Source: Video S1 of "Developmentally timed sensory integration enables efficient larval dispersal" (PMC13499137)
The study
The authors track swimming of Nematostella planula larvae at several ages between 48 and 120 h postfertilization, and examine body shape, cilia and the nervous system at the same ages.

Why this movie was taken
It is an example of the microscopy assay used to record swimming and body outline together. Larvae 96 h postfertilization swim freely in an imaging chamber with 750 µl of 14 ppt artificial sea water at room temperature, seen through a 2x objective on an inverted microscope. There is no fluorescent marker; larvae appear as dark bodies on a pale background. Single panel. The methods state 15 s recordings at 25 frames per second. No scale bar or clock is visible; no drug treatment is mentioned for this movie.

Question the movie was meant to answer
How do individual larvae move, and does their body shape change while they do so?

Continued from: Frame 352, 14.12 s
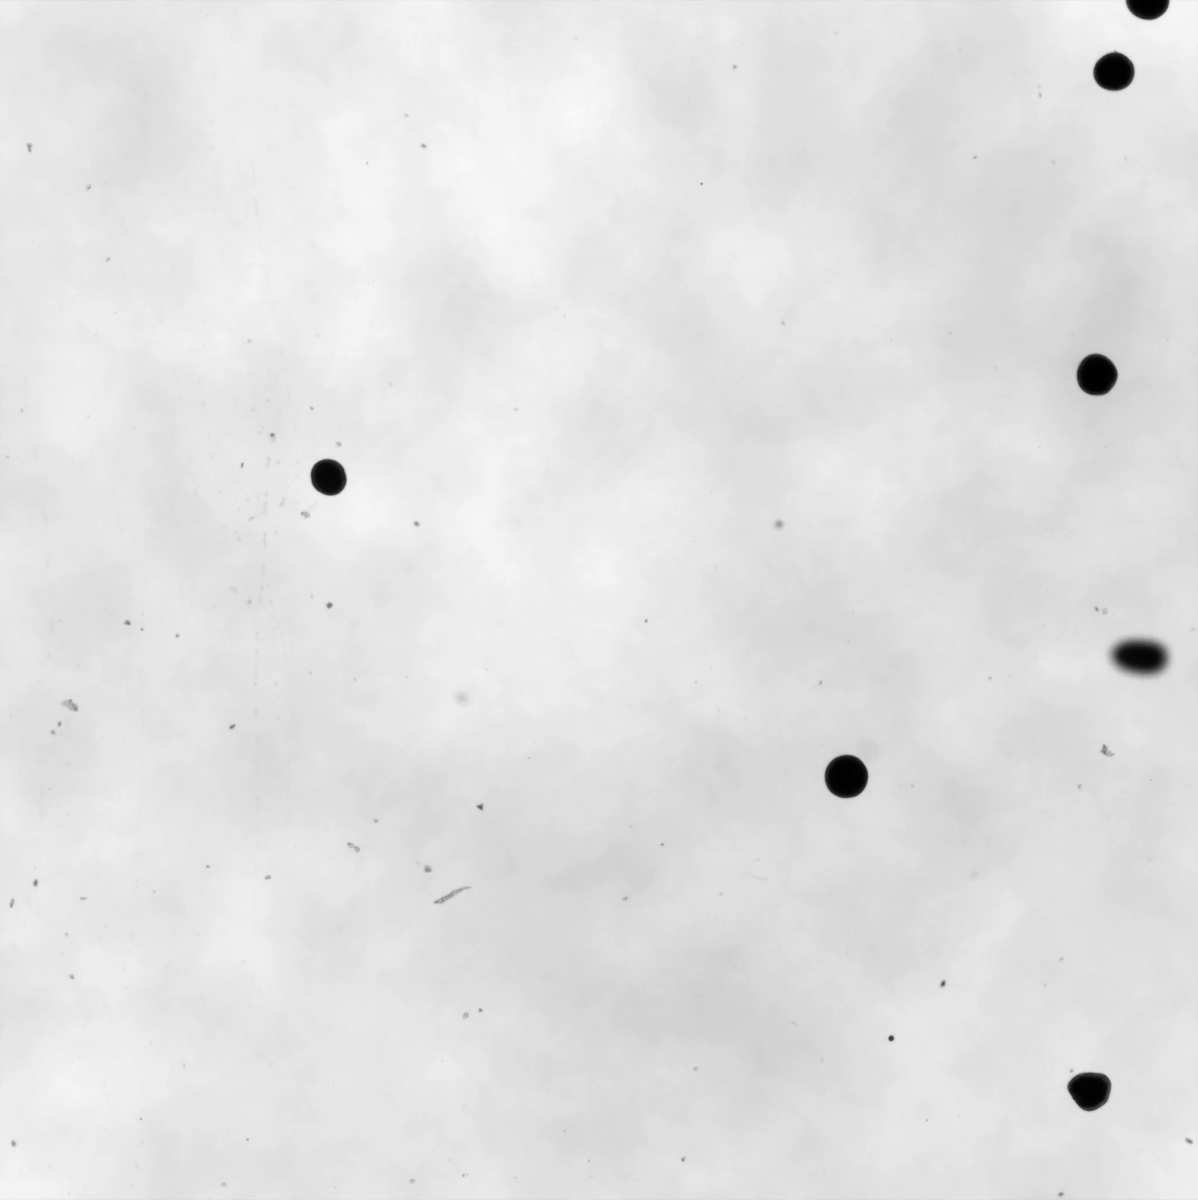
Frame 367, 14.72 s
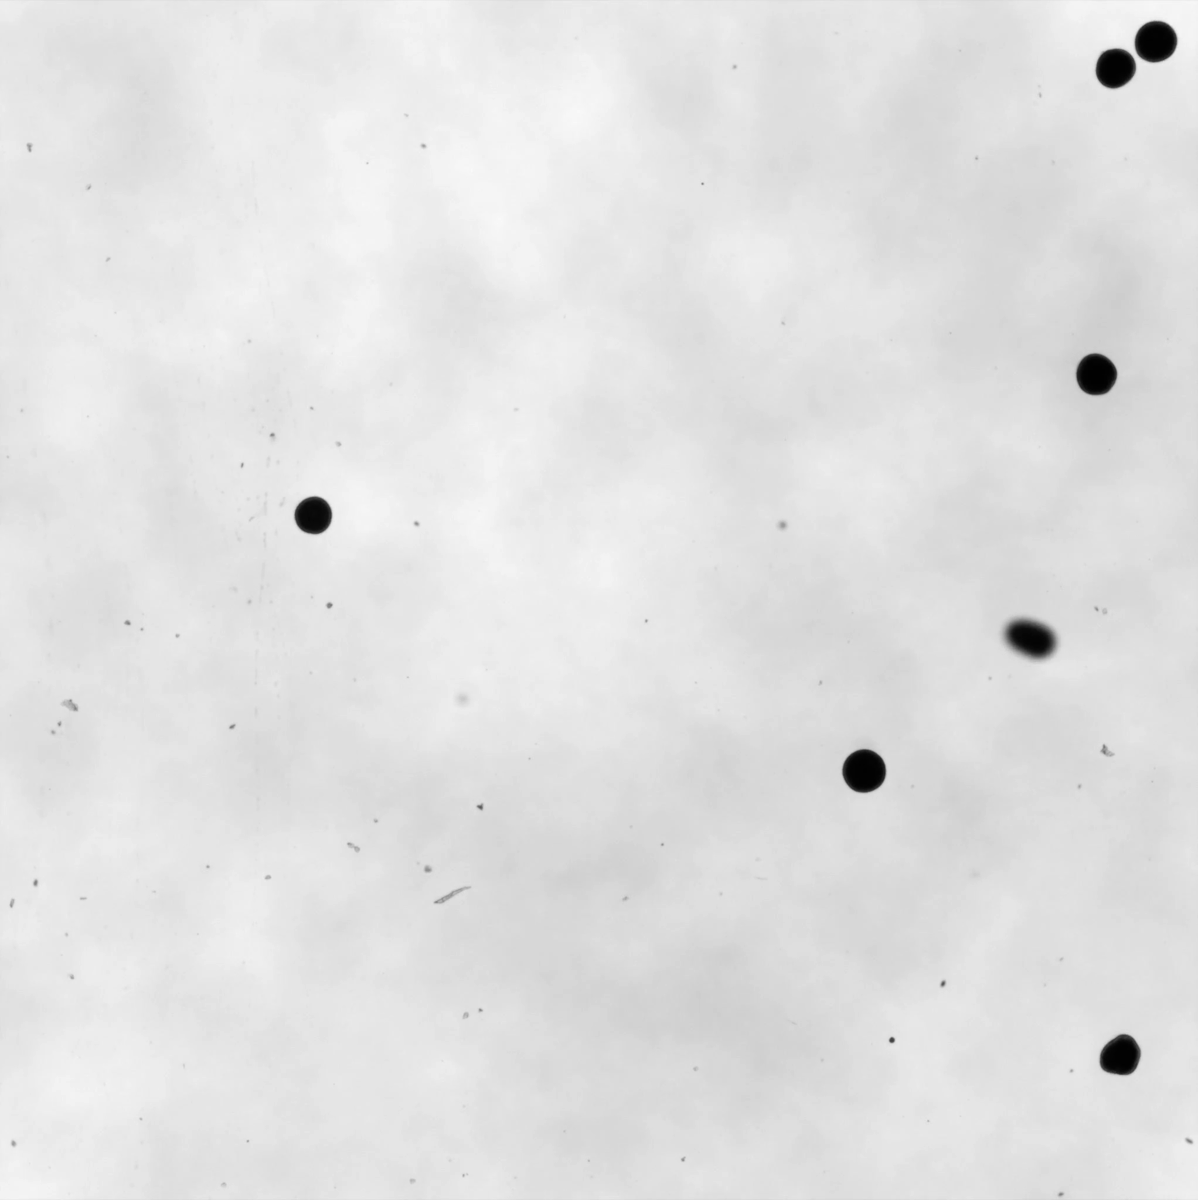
The fastest larva is probably entering the next turn of its helix. It slows from a brief 2.7 to about 1.1 body lengths per second as its heading swings through roughly 120 degrees and its faint oval rounds. The slowing comes about where its 1.7 s rhythm predicts, but no full stop is seen, and rhythmic ciliary slowing is not excluded.

The lowest larva keeps about 1.8 body lengths per second on a curving path. Its corners persist for the whole interval and turn with the body, each holding its place relative to the heading, with one almost directly in front. This weakens a brief twitch and favours a fixed shape, though sustained contraction remains possible.

The elongated larva swings its long axis some 20 degrees with its path at about 3.5 body lengths per second without visible bending, as ciliary steering would do.

Another larva, speeding up to about 2, comes within a quarter body width of a nearly still one, which shows no clear avoidance. Across these larvae, movement varies far more than any proven change in body shape.

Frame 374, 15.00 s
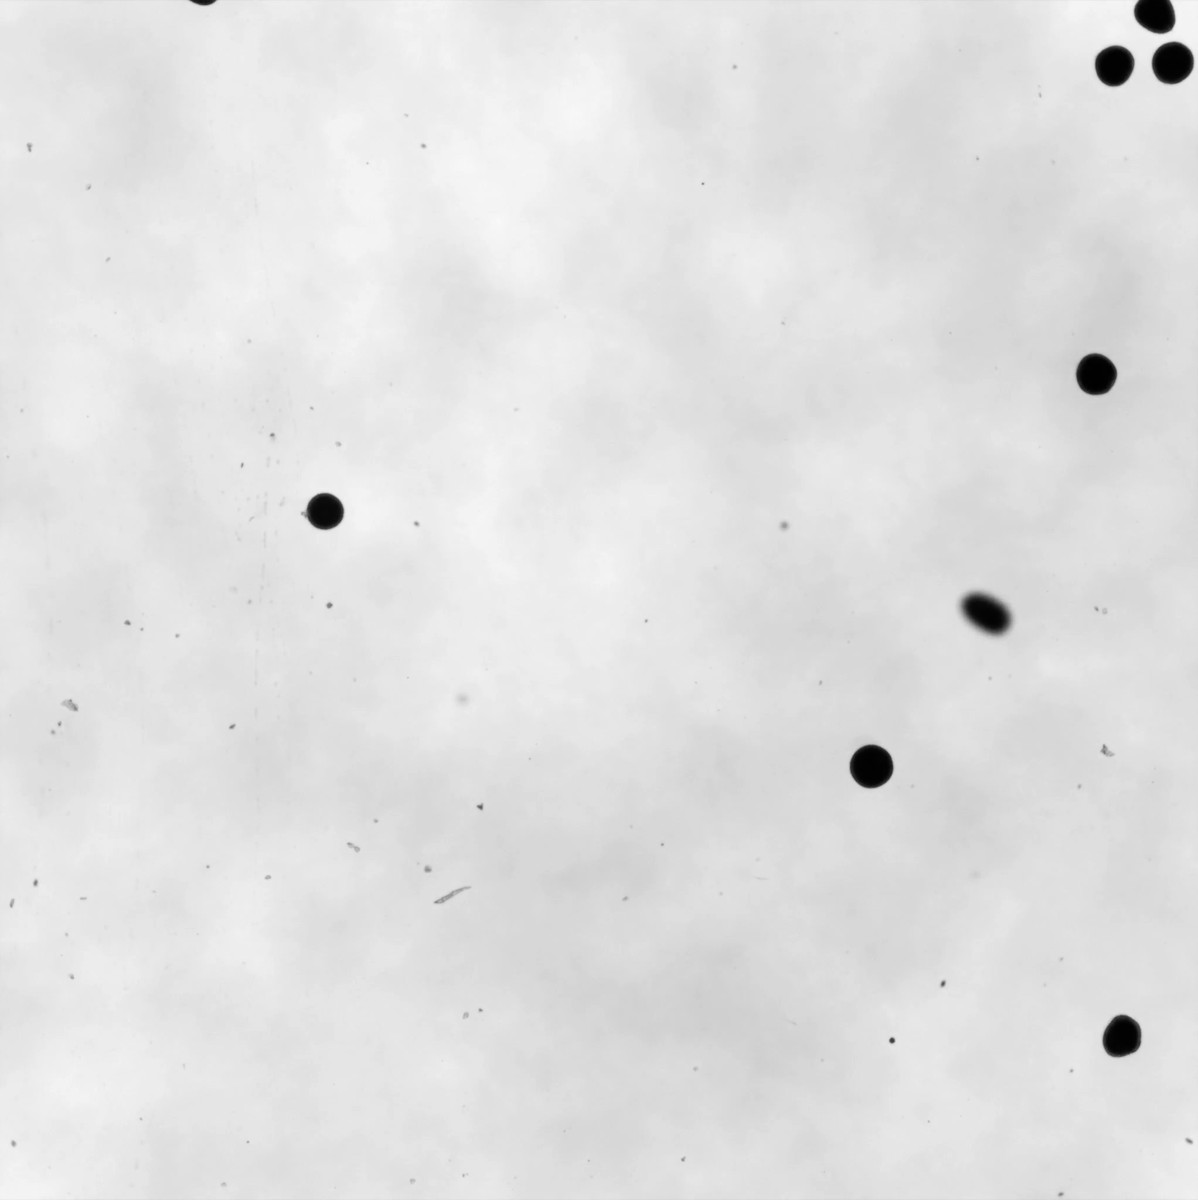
The fastest larva is still in its slow phase and barely begins to regain speed before the recording ends. It stays round at about 1.2 body lengths per second while its heading keeps swinging, so the last turn of its probable helix is incomplete and rhythmic ciliary slowing cannot be excluded.

The lowest larva swims on at about 1.7 body lengths per second while its corners soften without moving relative to its heading and it becomes slightly egg-shaped. Tilting of a fixed shape or partial relaxation of a contraction could do this.

The elongated larva turns its long axis another 10° or so with its path at about 3.4 body lengths per second, unbent, as expected of ciliary steering. One larva moves off from its nearly still neighbour at about 2.2 while a blunt-cornered larva swims in beside them; the still one only tilts slightly. The movie therefore shows varied swimming, with changes in outline mostly explicable by orientation.

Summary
*Nematostella* planulae swim with a coat of motile ectodermal cilia, aboral pole in front (PMC11019245); the cilia are not resolved here. At 0 s the larvae were compact, and over 15 s their speeds ran from almost still to nearly 4 body lengths per second. The fastest larva looped repeatedly, always turning the same way and slowing sharply near 1.1, 2.9, 4.6, 6.4, 8.0, 9.6, 11.2 and 12.9 s, probably on a helix seen in projection. One larva barely moved throughout. The larva that was indented at first became round by about 4 s and then swam once round a circle about one body length in radius. A clearly elongated larva, first seen whole by 6.84 s, swam at up to 3.5 body lengths per second and turned without bending. An irregular larva carried a knob at its leading end and repeated its whole outline about every 1.9 s, at 2.3-3.5 body lengths per second, until about 11 s. The lowest larva was faintly three-cornered at about 5-10 s, smooth and round by 12.79 s, strongly three-cornered by 14.12 s and egg-shaped by 15.00 s.

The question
The movie answers this partly. Individual movement is clear: larvae loop, circle, arc, cruise along their long axis or barely move (fastest larva, 1.77-14.72 s; once-indented larva, 4.71-14.12 s). Outline also changes, but true shape change is unproven, because a silhouette cannot separate contraction from a body turning. Most changes look like turning. The irregular larva's outline repeats closely over nearly four cycles (3.98-10.90 s), as a rigid lumpy body spinning on its axis would do. The elongated larva's outline shortens by about a tenth in two arcs (7.52-8.61 and 10.09-10.90 s) as its speed in view falls, which fits tilting out of the plane. The best remaining candidate for contraction is the lowest larva at 14.12-15.00 s, but its corners return at similar places relative to its heading as before. In 4-day planulae the longitudinal body-column muscle is only beginning to form (PMC4088927), though this does not exclude contraction. No larva was shown to lengthen or shorten, although they differ in shape from one another.

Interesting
1. The fastest larva slows about every 1.7 s. When slow it is round; when fast it keeps its width but looks about 7% shorter along its path. A slightly flattened body turning end-on at each near-stop would do this, whereas ciliary slowing alone would not change the outline. In simulations, a chiral wave of ciliary beating produces helical paths (PMC8187229). I am confident of the rhythm in this one animal and fairly confident of the helix. Two perpendicular cameras plus high-speed imaging of cilia would test it.

2. The indented larva's dent stayed at its trailing pole until it faded at about 2.5 s, so it probably marked the oral end. The body then widened to a circle and stayed round while circling at about 0.7 body lengths per second. It may have turned end-on, perhaps against a chamber surface, hiding the dent; relaxation of a contraction is the alternative. My confidence is moderate for the pole and low for the surface. Filming in 3D with labelled surface landmarks, with and without a muscle relaxant, could decide.

3. Nearly still larvae show no clear reaction when neighbours pass (7.52 and 14.72-15.00 s for two such larvae). The first is not simply drifting: it creeps round a small circle until about 11 s and then almost stops, while particles keep a straight drift. It may be held end-on near a surface or have weak ciliary thrust. I am unsure which; tracer-particle flow imaging would show whether the cilia beat.

